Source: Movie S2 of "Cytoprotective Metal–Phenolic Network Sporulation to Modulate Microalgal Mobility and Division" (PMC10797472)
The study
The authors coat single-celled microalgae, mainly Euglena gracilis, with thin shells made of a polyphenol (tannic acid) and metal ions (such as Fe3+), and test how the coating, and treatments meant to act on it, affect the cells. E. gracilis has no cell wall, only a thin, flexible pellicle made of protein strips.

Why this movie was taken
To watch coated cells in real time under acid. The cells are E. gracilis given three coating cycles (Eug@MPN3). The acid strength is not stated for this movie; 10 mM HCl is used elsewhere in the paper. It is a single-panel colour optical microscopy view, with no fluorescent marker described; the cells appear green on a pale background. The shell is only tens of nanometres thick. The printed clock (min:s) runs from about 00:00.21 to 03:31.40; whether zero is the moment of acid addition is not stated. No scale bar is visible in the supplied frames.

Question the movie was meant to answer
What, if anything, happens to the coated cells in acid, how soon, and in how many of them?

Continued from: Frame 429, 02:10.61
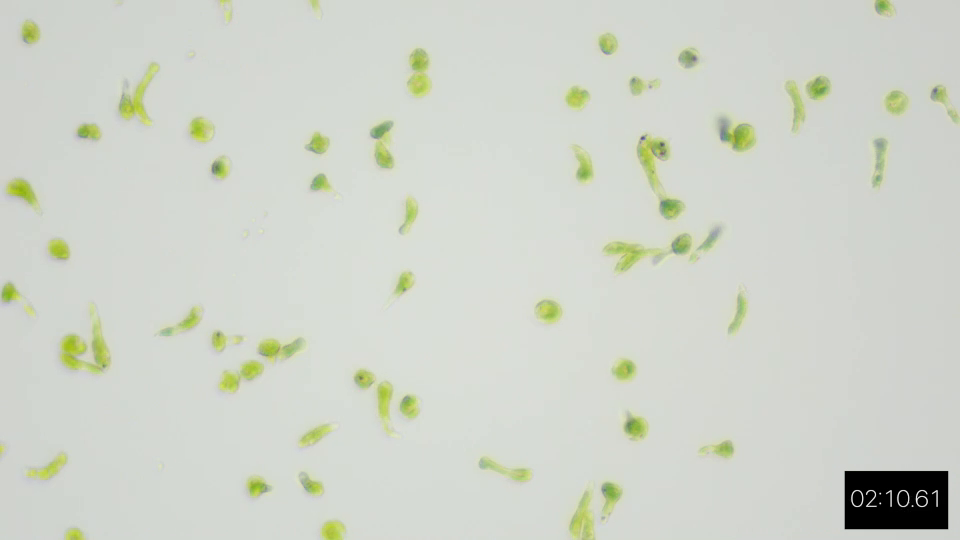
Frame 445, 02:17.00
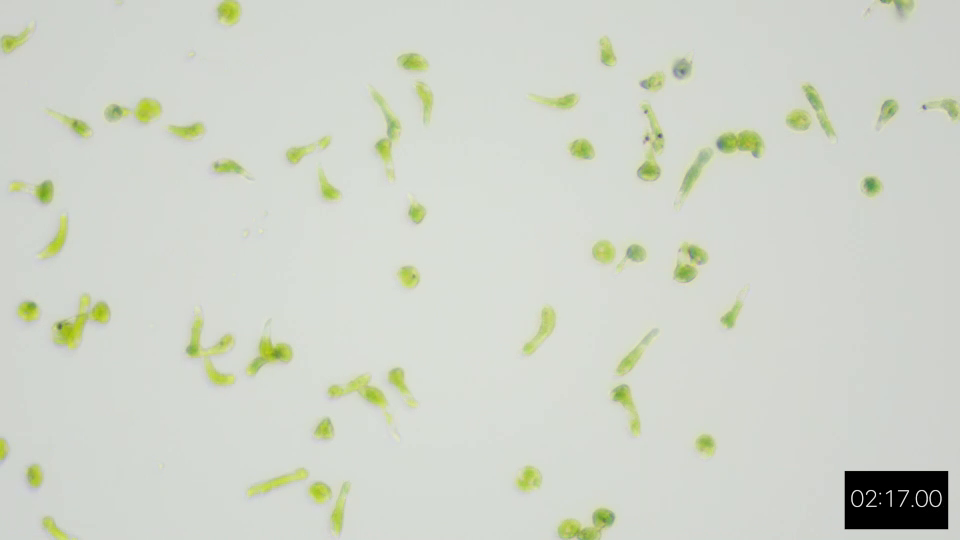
The coated cells remain in vigorous, unsynchronised metaboly, with no shared stopping or locking of shape. The cell below the speckled pair lengthens from a ball into a spindle within about 3 s and then stays long, while the far-right rod gathers into an upper bulb by 02:12 and is round by 02:15. An upper-right pair swaps roles again, the rod compacting as its partner becomes long.

In the speckled pair, the long cell drives its chloroplasts into its lower end, leaving a thin neck, while its dark spot stays at the opposite tip. The other cell extends upward, and one spot ends up near its new tip. Uncoated cells also carry dark spots near one end, so this position fits ordinary cell contents as well as attached iron–tannate.

To their right, a blurred dark body sharpens into a green cell, again supporting defocus over shedding. A small pale-green piece near the cluster below could be a fragment or a tail tip. Pigment otherwise stays contained, with no clear lysis or swimming.

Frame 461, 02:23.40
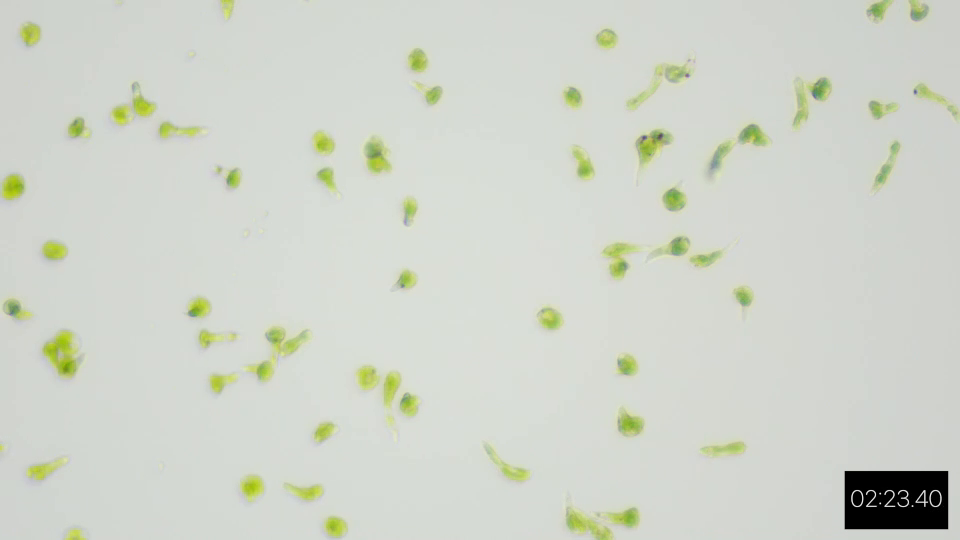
The coated cells remain in strong, individually timed metaboly about two minutes after the acid caption, with no shared arrest in one shape. The rod below the speckled pair swells at its upper end by 02:18.6, draws in its pale tail and is a ball by 02:23. The isolated cell further below goes from an upward tail, through a ball at 02:20, to a downward tail. This suggests the contraction can run end to end in about six seconds, though turning while round is possible.

In the touching pair between them, both cells extend pale tips and separate, probably helped by their own reshaping. Elsewhere, a round cell at far right becomes a rod as several long cells lower down compact.

In the speckled pair, the dark-spotted upper end thins to a narrow pale link, then settles back beside its partner as a fuller green body. It was therefore probably a cell end, not a shed piece. Spots stay with the cells, so iron–tannate and inclusions remain unresolved. Pigment stays contained, without clear lysis or swimming.

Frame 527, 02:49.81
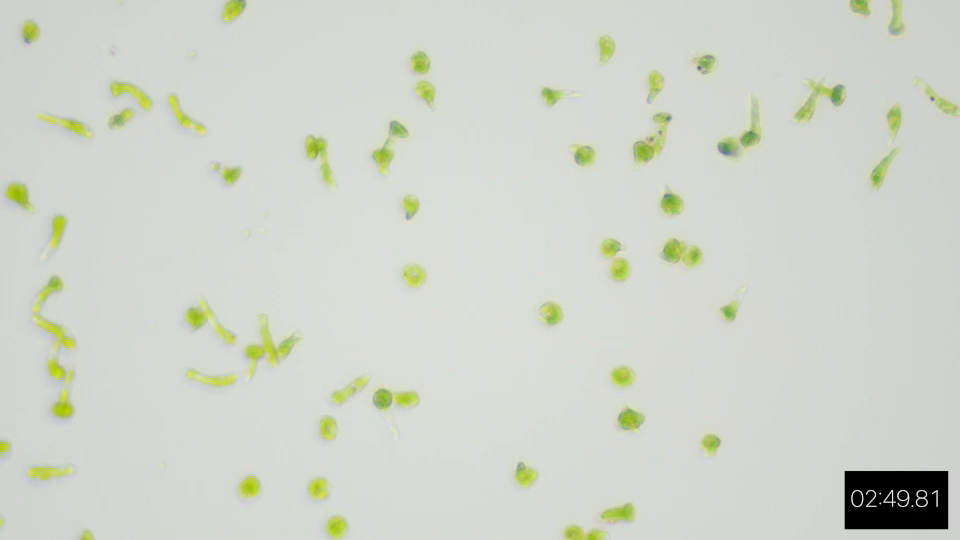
The coated cells keep up vigorous metaboly about two and a half minutes after the acid caption, and it is now plainly a repeating rhythm. The cell below the speckled pair is a ball with a short upward tip near 02:23, 02:36 and 02:49. Between these it twice passes from a lower bulb with an upward tail to an upper bulb with the tail below, so the bulge travels the same way each time. Its cycle takes about 13 s, but most isolated cells that can be followed over the past minute take about 15 s, within a range of 13–17 s. The isolated cell further below repeats its tail-down, rod and tail-up sequence after roughly 16–17 s. Such different timings argue for a pacemaker inside each cell.

In other euglenoids the bulge runs from front to rear (PMC6283989); if that holds here, the lower end of the cell below the pair is its front.

In the lower-left cluster, compact cells stretch into a long chain yet remain touching, perhaps entangled or stuck by residual coating. Spots persist on the speckled pair but do not report the shell. Pigment stays contained, with no clear lysis or swimming.

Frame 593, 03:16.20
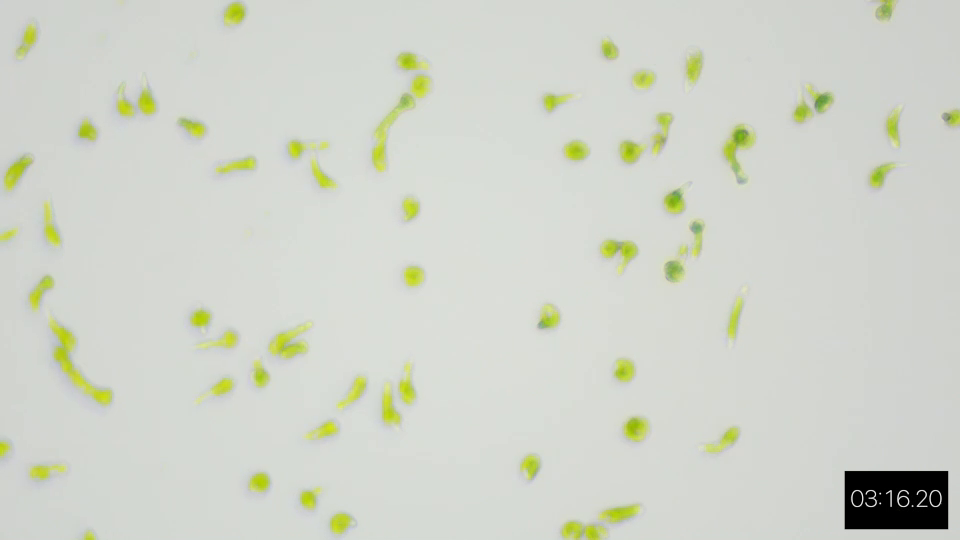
The coated cells are still in vigorous metaboly nearly three minutes after the acid caption, and the rhythm is widespread. The cell below the speckled pair completes two more cycles: ball with upward tip, lower bulb, upper bulb with tail below, then ball again near 03:03 and 03:16. The touching pair beneath it twice extends pale tips, elongates and compacts, while the lower-left cluster alternates between clump and chain about every 15 s.

Cells pass through different shapes at the same moment. The share that is elongated stays near four in ten, varying no more than chance would give, so the cells have similar periods without acting in unison. This fits separate internal oscillators with similar kinetics, perhaps in calcium signalling or pellicle motors. The isolated lower cell repeats its ball and tail-down forms after about 13 s this time, shorter than its previous 16–17 s, so the cycle length also varies within a cell.

The speckled pair's spots persist until about 03:12 but are faint at 03:16, as the cells' tint shifts slightly across the field. A focus change could hide them, so loss is not shown. Pigment stays contained, with no clear lysis or swimming.

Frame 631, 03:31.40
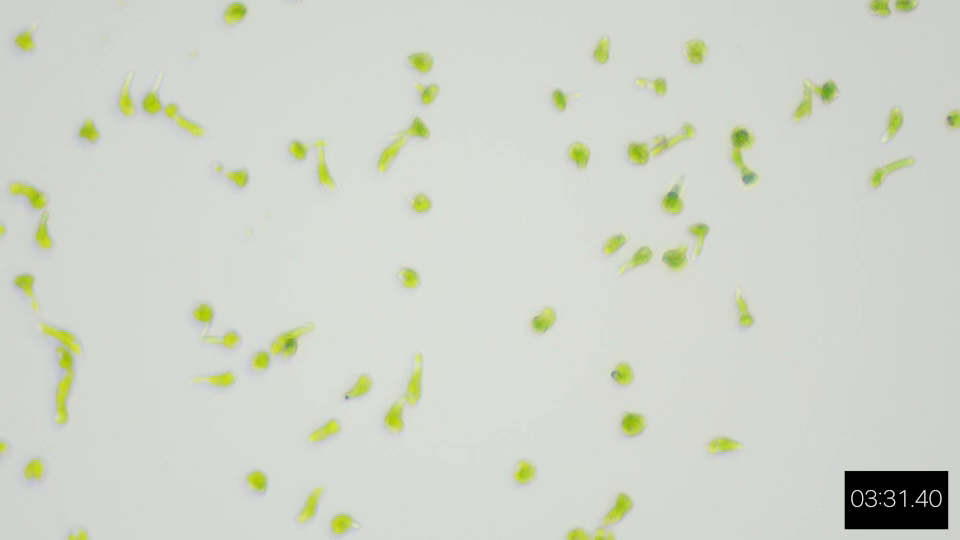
The coated cells are still in strong, individually timed metaboly as the movie ends, about three minutes after the acid caption. The cell below the speckled pair completes another cycle: it narrows upward from a lower bulb, carries its bulk to the upper end by 03:24, and is a ball with an upward tip by 03:29. The lower-left cluster clumps and then stretches back into a chain, while the upper-left pair rounds up and regrows its tails. An unchanged period, near 13 s in this cell, suggests intact energy supply and pellicle motors.

Faint dark spots show again in the speckled pair near 03:24, so their weakness at 03:16 was not complete loss. They stay fainter than at 03:12, but uncoated cells carry such spots too and focus has shifted, so they give no measure of the shell.

Overall, nearly all cells that can be followed moved from modest or no reshaping to vigorous metaboly within about a minute of the caption, without clear lysis, arrest or sustained swimming. Acid stimulation, a weakened shell or both could explain this; the movie cannot separate them or show shell removal.

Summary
*Euglena gracilis* has no cell wall; beneath the tannic acid–metal shell, its pellicle can change shape as protein strips slide past one another. Before acid, most of the roughly 65 coated cells were short spindles or ovals. Only about one in five of those that could be followed changed length noticeably, so three coating cycles limited but did not abolish this movement, called metaboly. The "Adding HCl" caption began near 00:24, where the whole field jumped at once, perhaps at a break in the footage. No clear response showed through 00:34. From about 00:43 many cells shortened and then lengthened again, first on the right and within seconds on the left. By 01:27 nearly all cycled, and by 01:37–01:49 they stretched to about 1.4–1.5 times their greatest length before acid. They passed between balls, tadpoles and rods, pushing chloroplasts into a travelling bulge, with periods mostly near 15 s and each at its own phase, until 03:31. Such sustained work indicates living, energised cells. I saw no clear lysis, lasting pigment loss, arrest or sustained swimming.

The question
The movie answers partly. Most coated cells went from little movement to vigorous metaboly after acid: compare the spindles and ovals at 00:28.25 with the tadpoles, rods and balls at 01:26.61, 02:17.00 and 03:31.40. On the printed clock the change appeared about 20 s after the caption began and reached nearly all followed cells within about a minute; exact acid arrival is not shown. The film's title card calls this shell disassembly, but the shell is too thin to resolve, and the dark spots occur in uncoated cells too. The new extension beyond the coated range is consistent with a loosened restraint, since uncoated cells in the companion movie are long rods. Those rods mostly swim rather than cycle, however, so the response is not simply a return to normal, and acid stimulation could contribute. Uncoated cells in acid and coated cells given neutral medium would be needed to separate these from mixing.

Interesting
1. *A cellular rhythm.* Most followed cells repeat the cycle about every 15 s (typically 13–17 s), out of phase, and one, with a 13 s period, carries its bulge the same way each time. In other euglenoids the bulge runs front to rear (PMC6283989). The rhythm is well supported; an internal oscillator, perhaps calcium-based, is a guess. Tracking shape alongside a calcium indicator, with calcium chelation, would test it.

2. *Longer than before.* Cells more than three times as long as wide are almost absent before acid and make up about a fifth of the outlines afterwards. A shell that held the pellicle compact and then weakened would explain this; I am confident of the change but not its cause. Imaging a labelled shell while tracking cell length would show whether each cell's first long stretch follows loss of its coat.

3. *Metaboly without swimming.* Cells deform strongly yet never clearly swim here, before or after acid. The companion movie titled as a revival of motion shows many cells swimming, so if these are the same kind of coated cells after release, their flagella were probably trapped, inactive or regrown rather than permanently lost. Flagellar imaging in uncoated, coated and acid-treated cells, followed for longer, would distinguish these.

